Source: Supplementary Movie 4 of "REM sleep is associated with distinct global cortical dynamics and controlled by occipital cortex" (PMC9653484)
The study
The authors use widefield calcium imaging through the intact, thinned and transparent skull of head-fixed mice trained to sleep under the microscope. EEG and neck EMG are used to score wakefulness, NREM and REM sleep, and the authors ask how activity across the dorsal cortex is organised in each state.

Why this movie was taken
It is an example of cortical activity during REM sleep in one mouse; a companion movie shows a second mouse. The Thy1-GCaMP6s mouse expresses a calcium sensor in cortical pyramidal neurons (layers 2/3 and 5). The signal is summed over many neurons, not single cells. The paper shows activity as change in fluorescence (ΔF/F0, z-scored); no colour bar is printed, but yellow-orange probably means higher and blue lower. Single panel labelled "REM": the dorsal cortex, with the two hemispheres above and below a horizontal midline; front and back are not labelled. Blood vessels are not masked. Acquired at 10 frames per second, played in real time; no clock or scale bar.

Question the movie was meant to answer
How is activity distributed over the dorsal cortex during REM sleep, and how does it change from moment to moment?

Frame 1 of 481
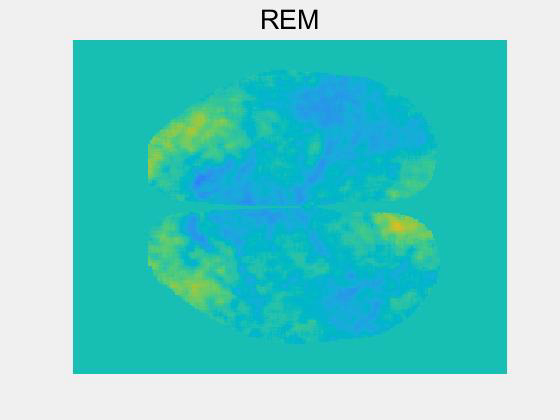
The system is the dorsal cortex of a sleeping mouse: paired sheets of tissue that include motor and somatosensory areas, with retrosplenial cortex along the posterior midline and visual cortex at the back. Pyramidal neurons in layers 2/3 and 5 carry GCaMP6s, which brightens when spiking and dendritic activity let calcium in. Each point pools many neurons and their processes, and the sensor decays over hundreds of milliseconds or more, so it reports local population activity rather than spikes. In REM sleep, brainstem and basal forebrain circuits are known to hold the cortex in a wake-like, cholinergic state while the muscles lose tone. The movie asks whether that activation is uniform or favours particular areas.

Here the cortex is unevenly active. If the tapered end is frontal, as its shape suggests, signal is raised in anterolateral, probably frontal motor, cortex of both hemispheres, and lower along the anterior midline and in much of lateral posterior cortex. The strongest focus lies in posteromedial cortex, probably retrosplenial or medial visual, with only a weaker counterpart across the midline. Callosal and shared thalamic input could explain the rough symmetry, with local drive added on one side. Haemodynamics may also contribute, and a single frame cannot show whether this pattern persists.

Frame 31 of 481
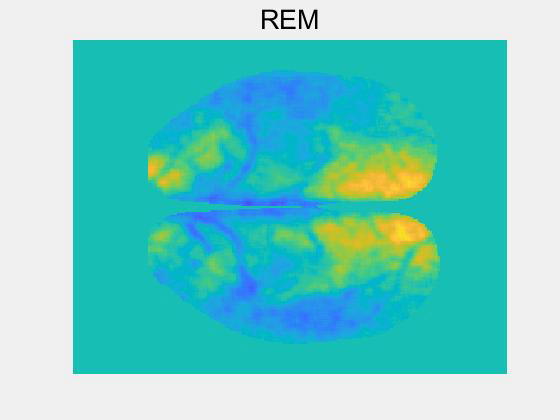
Over about three seconds, posteromedial cortex, probably retrosplenial with adjoining medial visual areas, becomes the main active territory. Its populations rise on both sides, drop almost to baseline at about 1.6 s, rebound within half a second as paired bands along the midline and finally extend laterally. The one-sidedness noted earlier was therefore transient. The joint rise suggests shared drive, perhaps from anterior thalamus or subiculum, which are known to excite retrosplenial pyramidal cells (PMC8233040), plus callosal coupling; these sources are not imaged.

About one second in, a compact patch of probable limb somatosensory cortex lights up in one hemisphere, flares again as the retrosplenial bands dip, and gains only a weak, broader counterpart across the midline before fading. Feedback from a REM twitch could explain it, but no movement is shown here. Later, frontal patches on both sides brighten briefly, while lateral cortex stays low.

So activation is regional and changes within a second. The signal averaged over the imaged cortex stays near zero throughout, so a shared average has probably been removed and each area is seen relative to the rest. Vessels that darken as posterior signal grows need not mean more blood.

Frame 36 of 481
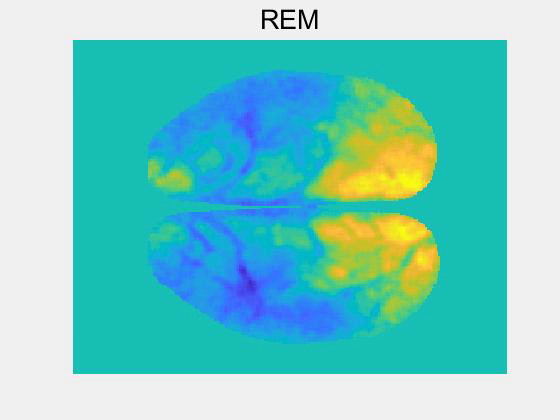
Posterior cortex is recruiting more of its pyramidal population while frontal cortex quietens relative to it, so the balance tips rearward within half a second. The probable retrosplenial territory brightens steadily on both sides, and activity extends into posterolateral, probably visual, cortex, reaching the lateral margin in one hemisphere and mainly the posterior rim in the other. The medial-first order fits retrosplenial output recruiting visual areas, to which it is known to connect, but a shared thalamic or brainstem drive, such as REM-associated pontine waves, could do the same with a later visual response; neither is recorded here.

The front edge of the active zone barely moves as the signal climbs, so the spread is lateral within posterior cortex and stops at a probable areal border, although vessels may sharpen it. The probable motor patches fade within a few tenths of a second, partly sensor decay after firing drops, while a frontal-pole focus lingers on one side. Lateral somatosensory cortex stays low. With the cortical average held near zero, a posterior rise must lower other areas on this scale, so the frontal decline is relative and does not by itself show suppression.

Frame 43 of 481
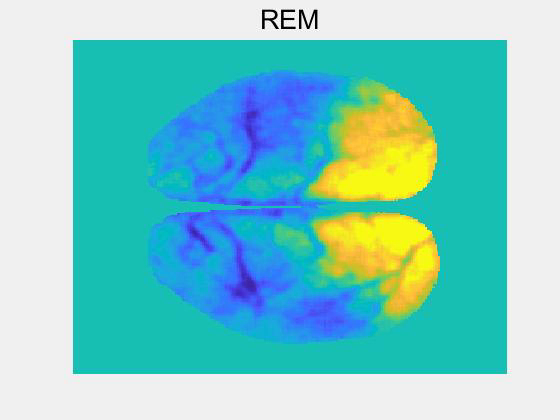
Posterior cortex is intensifying its activity in two steps, within the territory it already held. Over 0.7 s, the probable retrosplenial and medial visual populations climb on both sides, modestly at first and then more steeply, until much of the medial zone reaches the top of the display range, which hides any gradient within it. The anterior retrosplenial tip in one hemisphere first weakens slightly while the rear still climbs, then catches up in the last 0.3 s, so recruitment there runs from rear to front. Posterolateral, probably visual, cortex fills in more evenly in one hemisphere and mainly along the posterior rim in the other, so shared drive still seems to meet a local difference in recruitment.

Continued or repeated firing probably adds calcium faster than GCaMP6s decays. REM theta could pace it, but 10 Hz sampling leaves that rhythm poorly resolved and the slow sensor blurs it. The front border still holds, so the rear-to-front step stays inside the retrosplenial territory.

The one-sided frontal focus fades within about half a second, and lateral somatosensory cortex falls slightly. Anterior vessels darken in step with the posterior rise, as removal of the cortical average could produce without extra blood.

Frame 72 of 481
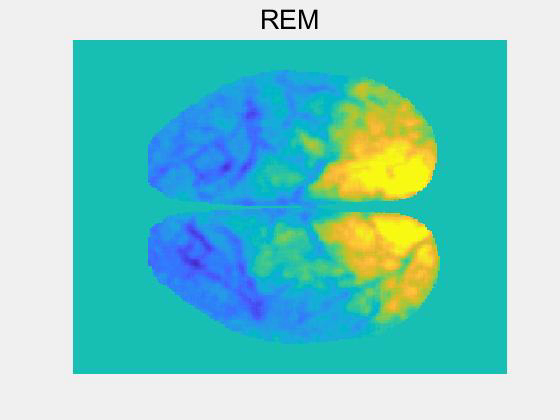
Posterior cortex passes its peak and begins to settle, while the probable retrosplenial core stays strongly active on both sides. Retrosplenial and visual signal climbs for another half to one second, then ebbs over about two seconds, with posterolateral, probably visual, cortex dimming most. This decline is slower than the cellular GCaMP6s half-decay of about 0.4–0.65 s measured in Thy1 mice (PMC4177405), so firing probably continues at a falling rate. Activity-evoked blood-volume increases, which typically lag by 1–2 s (PMC7758068), could also lower the signal.

Just ahead of the stable retrosplenial border, probable hindlimb-trunk somatosensory and parietal cortex becomes moderately active. The rise is broader in one hemisphere and lasts until the end; across the midline, a compact focus flashes early, fades within half a second, then reappears larger. Parietal-retrosplenial connections or twitch feedback could explain this. Lateral somatosensory cortex recovers slightly late on, while frontal cortex stays low, so posterior dominance softens without shifting to frontal areas. Anterior vessels darken, then fade, as posterior signal peaks and ebbs; that match fits the removed cortical average at least as well as a slow blood response.

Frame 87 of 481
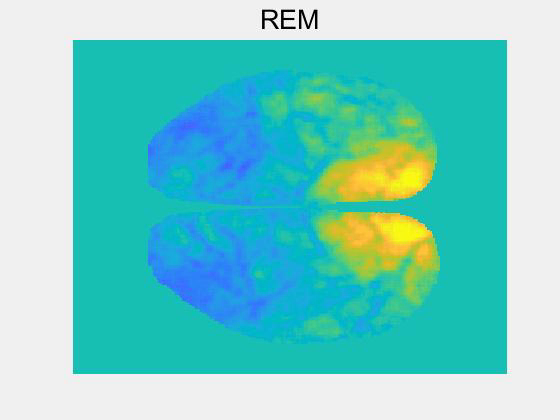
Posterior cortex is disengaging unevenly: visual populations withdraw first, leaving a bilateral retrosplenial core as the main active territory. Over 1.5 s, posterolateral, probably visual, signal falls markedly on both sides, while the medial core loses only its peak, contracting toward its posterior part behind an unchanged front border. The two territories can therefore separate, and retrosplenial activity does not simply mirror visual recruitment. Slow GCaMP6s decay could prolong the core, but persistence at this level suggests continued firing, perhaps supported by hippocampal-subicular or anterior thalamic input.

The parietal-trunk activity ahead of the core also subsides, the broad territory within about half a second and the compact focus across the midline more slowly. In the last few tenths of a second, lateral, probably somatosensory and auditory, cortex rises modestly, more widely in the hemisphere with the compact focus. Frontal cortex recovers slightly, mostly medially, as posterior signal falls; part of that is expected when each area is shown relative to the cortical average.

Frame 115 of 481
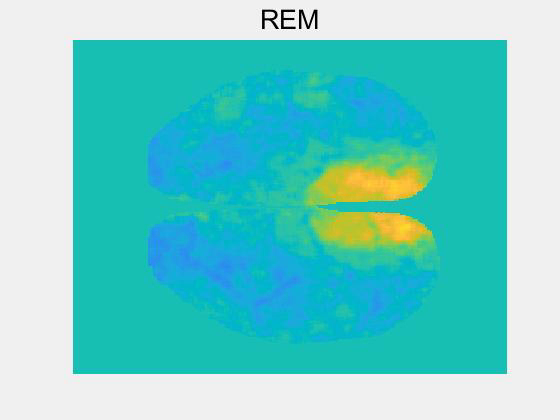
Retrosplenial cortex now holds the activity almost alone, as visual areas drop out on both sides. Over 2.8 s, posterolateral, probably visual, cortex falls from moderate to low, with only a slight brief rise in one hemisphere on the way, and the lateral flank of the core retreats until two similar bands remain along the midline. Those bands do not simply decay: they strengthen again together about two seconds in, more in one hemisphere, while visual signal stays low, then weaken over the last half second. This rebound is hard to explain by lingering GCaMP6s calcium and supports renewed firing, probably from shared subicular or anterior thalamic drive plus callosal coupling.

Lateral, probably auditory or adjoining somatosensory, cortex is active from the start in one hemisphere and joined by a weaker patch across the midline at about 1 s; both then fade, the weaker one sooner. Medial cortex just ahead of the retrosplenial border rises modestly late, possibly posterior cingulate-motor or trunk areas. Frontal cortex drifts slowly upward without a distinct focus, so there is no clear sign of local recruitment there beyond its level relative to the rest.

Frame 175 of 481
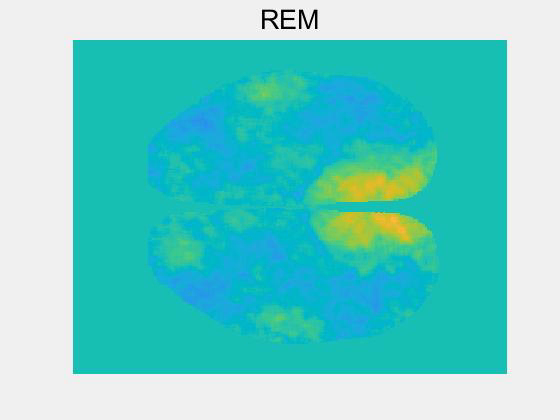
Retrosplenial cortex dips and then fires in another bilateral surge, after which it shares the cortex with lateral sensory areas. Its midline bands lose almost half their signal in the first half second, strengthen together to a peak about three seconds in, and the posterior rim brightens modestly. They drop markedly over the next 1.5 s, partly recover, then ease again. Falls this quick suggest firing dropped sharply, though the sensor blurs its timing; the recoveries point to repeated bouts of shared input on a sustained background.

As the bands drop, matching lateral patches, probably face or secondary somatosensory cortex, rise on both sides, peak when the bands are lowest and persist at varying strength. Callosal coupling or face and whisker twitches could explain the pairing, but no movement is recorded. A weak arc just ahead of the retrosplenial border comes and goes.

Frontal cortex is lowest around the retrosplenial peak and recovers by the end, much as a display relative to the cortical average would require. A distinct anterior, probably motor, focus in one hemisphere is not explained that way and favours local recruitment.

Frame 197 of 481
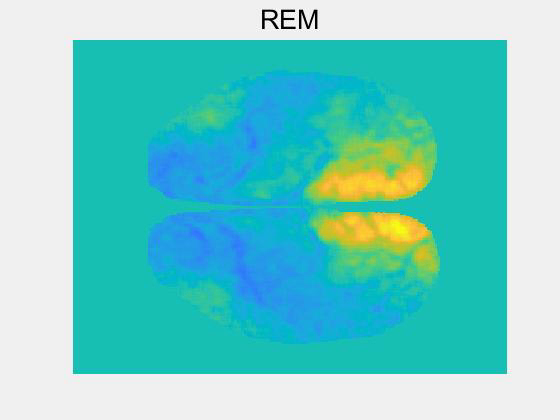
Retrosplenial cortex builds into a new surge, but this time one hemisphere leads. Its midline band strengthens over about a second while the opposite band holds and then weakens slightly; in the last 0.4 s that lagging band jumps to nearly the same level. The two sides can therefore be driven separately for a second or so, which qualifies the earlier emphasis on shared input. The late jump could reflect callosal recruitment or a new bilateral volley.

Visual populations rejoin during that jump, broadly in the lagging hemisphere and mainly medially and at the posterior rim in the other, repeating the earlier left-right difference.

The paired lateral sensory patches and the one-sided motor focus fade in about the first second. Matching anterolateral patches, probably orofacial sensory or motor cortex, then appear on both sides and persist. The rest of frontal cortex drops abruptly as its vessels darken, in step with the posterior jump. With the cortical average held near zero, much of that drop is expected from the posterior rise alone, so it is not clear evidence of reduced frontal firing.

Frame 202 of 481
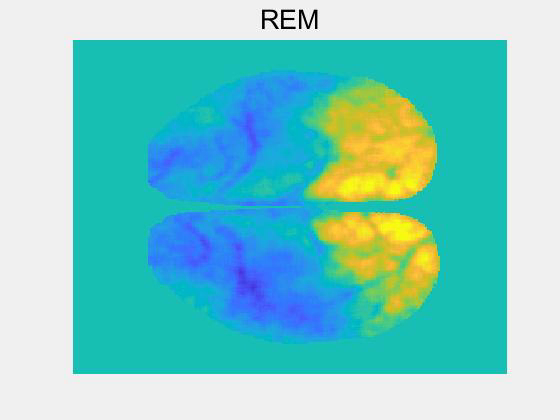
Visual cortex joins the retrosplenial surge on both sides, turning a midline event into activation of most of the posterior cortex within half a second. In the hemisphere whose retrosplenial band had lagged, visual populations rise out to the lateral margin, fastest in the first 0.3 s and then more slowly. Across the midline, posterolateral visual cortex and the posterior rim climb on a similar time course but to a somewhat lower level. A dark oblique line there is probably a vessel, so it need not mark an areal gap.

In the lagging hemisphere, visual cortex follows the retrosplenial band by only 0.1–0.2 s, a quicker outward spread than before. Such speed fits retrosplenial-visual coupling or a strong shared volley, perhaps thalamic or linked to pontine waves. The front border again holds, so activity does not sweep forward.

The paired anterolateral patches fade, and lateral somatosensory cortex falls, most deeply in the less recruited hemisphere. Part of this is the relative scale, but the difference between hemispheres is not, so input to somatosensory cortex may have been lower on that side.

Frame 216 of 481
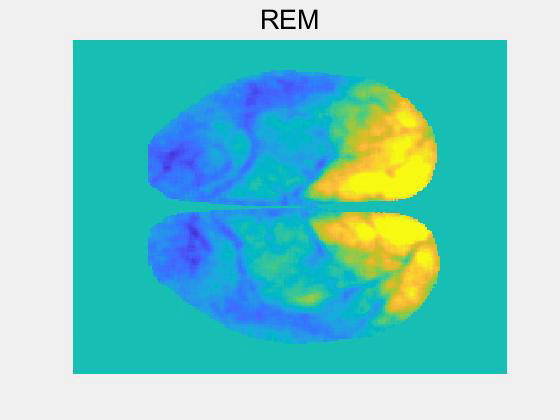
Retrosplenial cortex is still driving harder while visual recruitment starts to shrink, and somatosensory cortex then joins with its own event. The medial core climbs on both sides until much of it reaches the top of the display range. In the more broadly recruited hemisphere, visual populations peak about half a second in; their anterolateral part then falls by more than half while the posterior part and rim strengthen, so visual activity contracts toward the rear. Withdrawal thus again starts laterally while the core persists.

In the last half second, somatosensory cortex in the hemisphere where it had been most depressed rises broadly within about 0.3 s, then develops a compact focus, probably in whisker cortex. Its counterpart rises only weakly. Whisker-twitch feedback through thalamus could explain this one-sided onset, but so could internally generated input. The gap between it and the stable retrosplenial border argues against forward spread.

Frontal cortex falls on both sides as the somatosensory event starts, and far-lateral cortex falls in the opposite hemisphere. The somatosensory rise goes against this and is probably local recruitment; the frontal fall is relative to an average that somatosensory cortex now helps to raise.

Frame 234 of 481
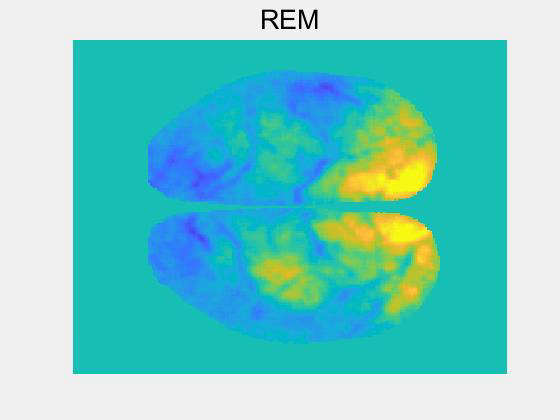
Activity is shifting from posterior to somatosensory cortex, which keeps recruiting as the posterior surge winds down over 1.8 s. The retrosplenial core and visual areas weaken on both sides, faster in the last second. Only the posterior medial core stays near the top of the range, while its anterior tip dims, especially in the broadly recruited hemisphere, more by fading than by retreat of a sharp border. The gradual decline fits waning drive smoothed by GCaMP6s decay.

The somatosensory event spreads beyond its first compact focus, which dims and partly returns. A neighbouring anteromedial patch, probably limb or anterior whisker cortex, grows to become the strongest somatosensory site by the end. The opposite somatosensory field rises moderately, then eases in the last few tenths of a second. Repeated twitch feedback or local recurrent recruitment could sustain this bilateral but unequal response.

Frontal cortex recovers slightly, as expected on a relative scale when the posterior surge wanes. Probable auditory cortex stays low on one side, so the recovery is not uniform.

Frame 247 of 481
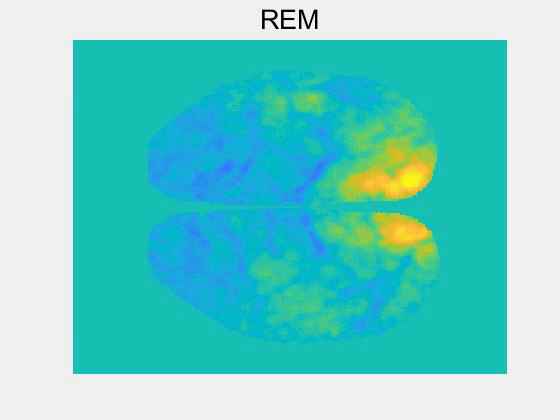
Sensory activity moves laterally as the posterior surge keeps winding down. In the hemisphere that led the somatosensory event, the limb or anterior whisker focus fades over about 0.7 s, with a weak remnant, consistent with reduced firing followed by GCaMP6s decay. Meanwhile lateral, probably secondary somatosensory or auditory, cortex rises from low to moderate. Across the midline the medial somatosensory field dims, and two neighbouring lateral patches emerge from about 0.5 s and persist to the end.

Earlier retrosplenial declines also coincided with paired lateral activity, so this may be a recurring pattern, perhaps a shift in thalamic or callosal drive. Face or whisker twitches remain possible.

Visual populations fall on both sides, most completely along the posterior rim of the somatosensory-leading hemisphere. The retrosplenial bands again contract toward their posterior cores, which stay strong, so drive there probably continues. Frontal cortex recovers gradually and diffusely as posterior signal falls, which the relative scale may largely explain; the compact lateral patches stand out from it and more likely mark local firing.

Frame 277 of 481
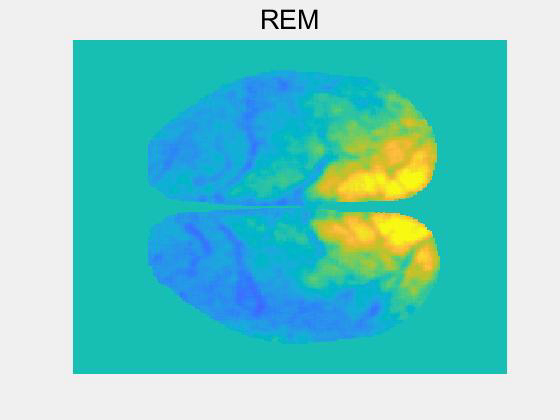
Retrosplenial cortex passes through a relative lull, then erupts into another posterior surge that recruits visual cortex within half a second. For the first second its bands weaken on both sides and posterolateral visual cortex falls low. The retrosplenial bands then rebuild for about 1.5 s while visual cortex stays quiet, before jumping to the top of the display range out to their usual front border. Visual cortex follows the midline bands by 0.1–0.3 s, so the surge spreads outward from retrosplenial cortex. The slow build followed by a sudden jump suggests rising retrosplenial drive that then recruits visual areas, perhaps with a shared volley. Visual recruitment is again broader in the same hemisphere, and mainly medial and along the posterior rim in the other.

During the lull, lateral sensory activity peaks first in the somatosensory-leading hemisphere. Across the midline it spreads into a broader, probably whisker somatosensory field about a second later, then fades, so the pairing is not strictly synchronous.

Frontal cortex recovers, then drops abruptly with lateral cortex as posterior cortex surges. The mirror image is immediate, as a display relative to the cortical average would produce, so coordinated suppression cannot be concluded.

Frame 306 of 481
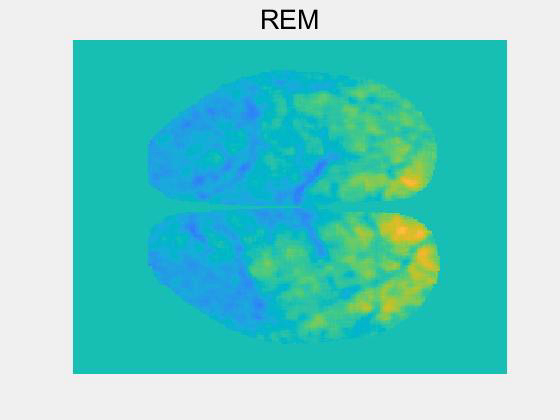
Retrosplenial drive peaks, wanes and then collapses, leaving activity spread across lateral posterior cortex. The midline bands intensify for about half a second, ease over the next two seconds, then drop together within the last 0.5 s, losing half their signal in 0.2 s and leaving foci near the posterior rim. Such a steep bilateral loss suggests shared input stops abruptly. It is faster than the cellular GCaMP6s half-decay of about 0.4–0.65 s (PMC4177405), so sensor decay alone is unlikely to explain it: a rise in the rest of cortex, which lowers the bands on this relative scale, or slight motion probably adds to it.

Visual recruitment follows its own course. In the usually broader hemisphere, lateral visual cortex fades, then rebounds about half a second before the collapse. Across the midline, visual cortex fills in while the first hemisphere fades; as the core falls, activity there broadens into probable whisker and lateral sensory cortex. The narrower recruitment noted earlier is therefore not a fixed limit of that hemisphere.

Medial limb-trunk patches and a one-sided motor focus rise briefly near the peak, so anterior cortex is not uniformly low. Medial loss with lateral gain shows that relative activity is redistributed; whether total activity also falls cannot be read here.

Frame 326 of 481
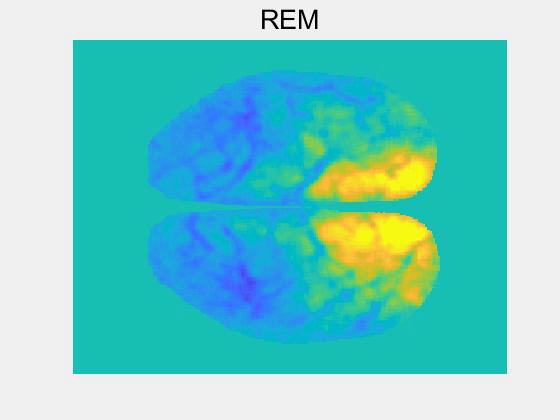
Retrosplenial cortex completes its collapse, then launches another bilateral surge that has not yet recruited much of visual cortex. In the first 0.3 s, retrosplenial and visual activity drop low on both sides while matching lateral foci, probably secondary somatosensory or auditory cortex, brighten together. This again pairs posterior disengagement with lateral recruitment. The drop is faster than GCaMP6s usually decays, so it probably combines reduced firing with the rise elsewhere, which lowers posterior cortex on a relative scale, or with motion.

The retrosplenial bands begin rebuilding while the lateral foci persist. Posterior cores lead for about a second, then the bands strengthen steeply in the last 0.7 s. Activity advances from the rear of the bands to their usual front border over about 0.2 s and outward into visual cortex slightly later. This is a short spreading activation from posterior retrosplenial cortex, by local coupling or by shared input that reaches successive areas later. Visual cortex joins mainly along one hemisphere's posterior rim so far.

Lateral foci fade and frontal cortex, which had partly recovered, drops again, as the relative scale requires of much of the cortex outside the surge. A compact parietal or limb patch persists ahead of the border on one side, so not all anterior cortex falls.

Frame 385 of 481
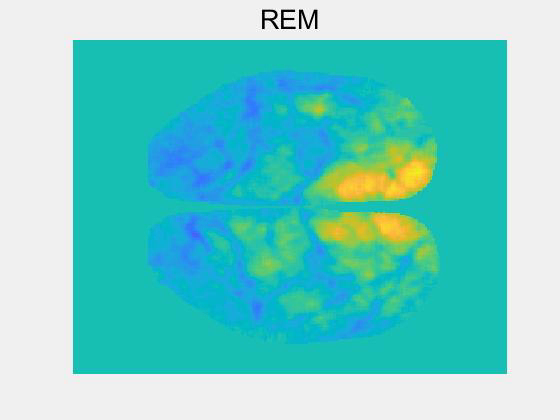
Retrosplenial cortex sustains its surge for about three to four seconds before waning, and visual cortex joins in stages. During the first second the midline cores intensify to the top of the display range, as visual populations brighten strongly along the posterior rim of one hemisphere and moderately across the midline. About two seconds later that second hemisphere's visual cortex peaks out toward its lateral margin, while the first has begun to weaken. Staggered peaks favour local differences in recruitment on top of shared drive.

Over the last two seconds or so visual signal drops and the retrosplenial bands narrow, more gradually than in the previous collapse, so drive probably tapers. Limb-trunk sensorimotor patches, weakly present throughout, strengthen on one side, and lateral somatosensory foci emerge in both hemispheres, again pairing posterior disengagement with lateral activity. Frontal cortex recovers only partly as the posterior surge wanes, so it shows no clear recruitment of its own.

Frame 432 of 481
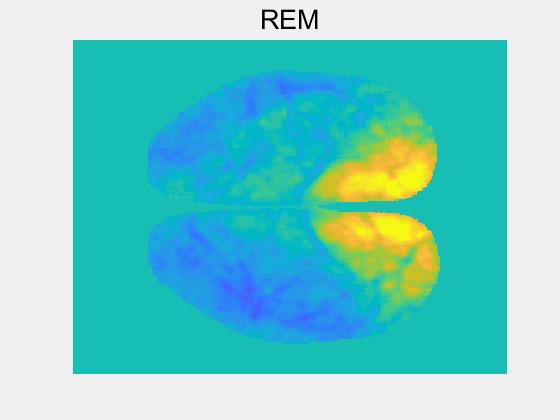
Retrosplenial cortex withdraws into its longest lull since its first surge, though a less deep one than the brief collapse near 31 s, then re-ignites on both sides. Over the first 1.6 s its bands fade to weak posterior foci, while the limb-trunk and lateral sensory patches mostly subside, so this time posterior disengagement brings only scattered anterior activity: a one-sided anterolateral focus, probably orofacial motor cortex, and a brief compact limb or whisker patch. The pairing with lateral activity is therefore not obligatory.

Posterior foci then rebuild slowly for about 1.5 s. Visual activity first falls in one hemisphere as it rises across the midline, again suggesting locally set recruitment. Within the last half second both bands jump to the top of the display range out to their usual front border, and visual cortex follows about 0.2 s behind, mainly in the hemisphere where it had fallen; in the other only its medial part joins. This repeated build-and-jump fits growing retrosplenial drive that spills into visual areas, perhaps with a shared volley.

Frontal and lateral cortex drop as this happens, much more deeply in one hemisphere. The drop is expected on a relative scale, but its asymmetry is not, so activity outside the posterior surge probably differed between sides.

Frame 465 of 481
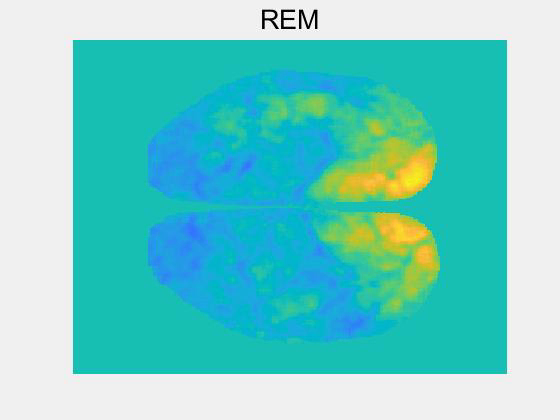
Retrosplenial cortex passes its peak while visual populations are still recruiting, then the whole posterior surge tapers and lateral sensory cortex joins. Visual activity expands over the first second, reaching the lateral margin in the usually broader hemisphere, as the medial core begins to ease. This outward, late recruitment fits spread from retrosplenial cortex or staggered local responses to shared drive. Over the next two seconds both territories dim gradually behind the usual front border, leaving posterior retrosplenial foci strongest; the slow decline suggests waning rather than abruptly stopped firing.

A parietal or limb patch ahead of the border strengthens briefly on one side, then fades. In the last second, lateral patches, probably whisker or secondary somatosensory cortex, grow into a broken arc in that hemisphere, with a weaker, later counterpart across the midline. The pairing with posterior waning thus returns, unequally; twitch feedback remains possible.

The hemisphere that had dropped most partly recovers as posterior signal falls, while frontal cortex stays low, so the relative scale alone does not explain which areas recover.

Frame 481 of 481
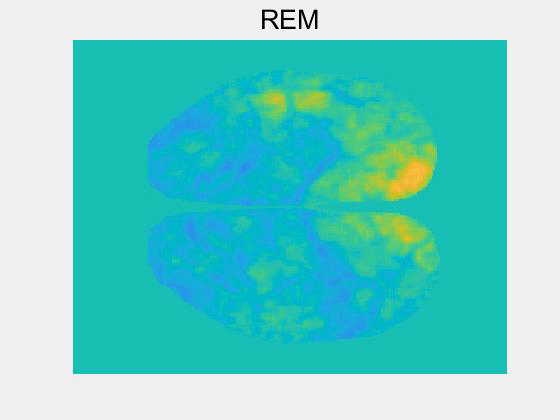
Retrosplenial cortex is letting go of its surge, and lateral sensory cortex takes a larger share of the activity. The midline bands hold for about 0.8 s, then dim together within a few tenths of a second, leaving mainly posterior foci. Visual populations separate by hemisphere: on the side with the broken lateral arc they brighten slightly before easing but stay moderately active, while across the midline they fall low.

As the bands drop, a compact limb or whisker somatosensory patch peaks in that second hemisphere and fades within about half a second. The opposite arc instead sharpens into two adjacent lateral foci, strongest at the end. This again pairs posterior waning with unequal lateral recruitment; twitch feedback remains possible. Frontal cortex recovers over the last 0.8 s or so, as the bands drop, which is largely expected on a relative scale.

Overall, this REM episode shows repeated, graded retrosplenial surges with variable visual and sensory recruitment, rather than uniform cortical activation.

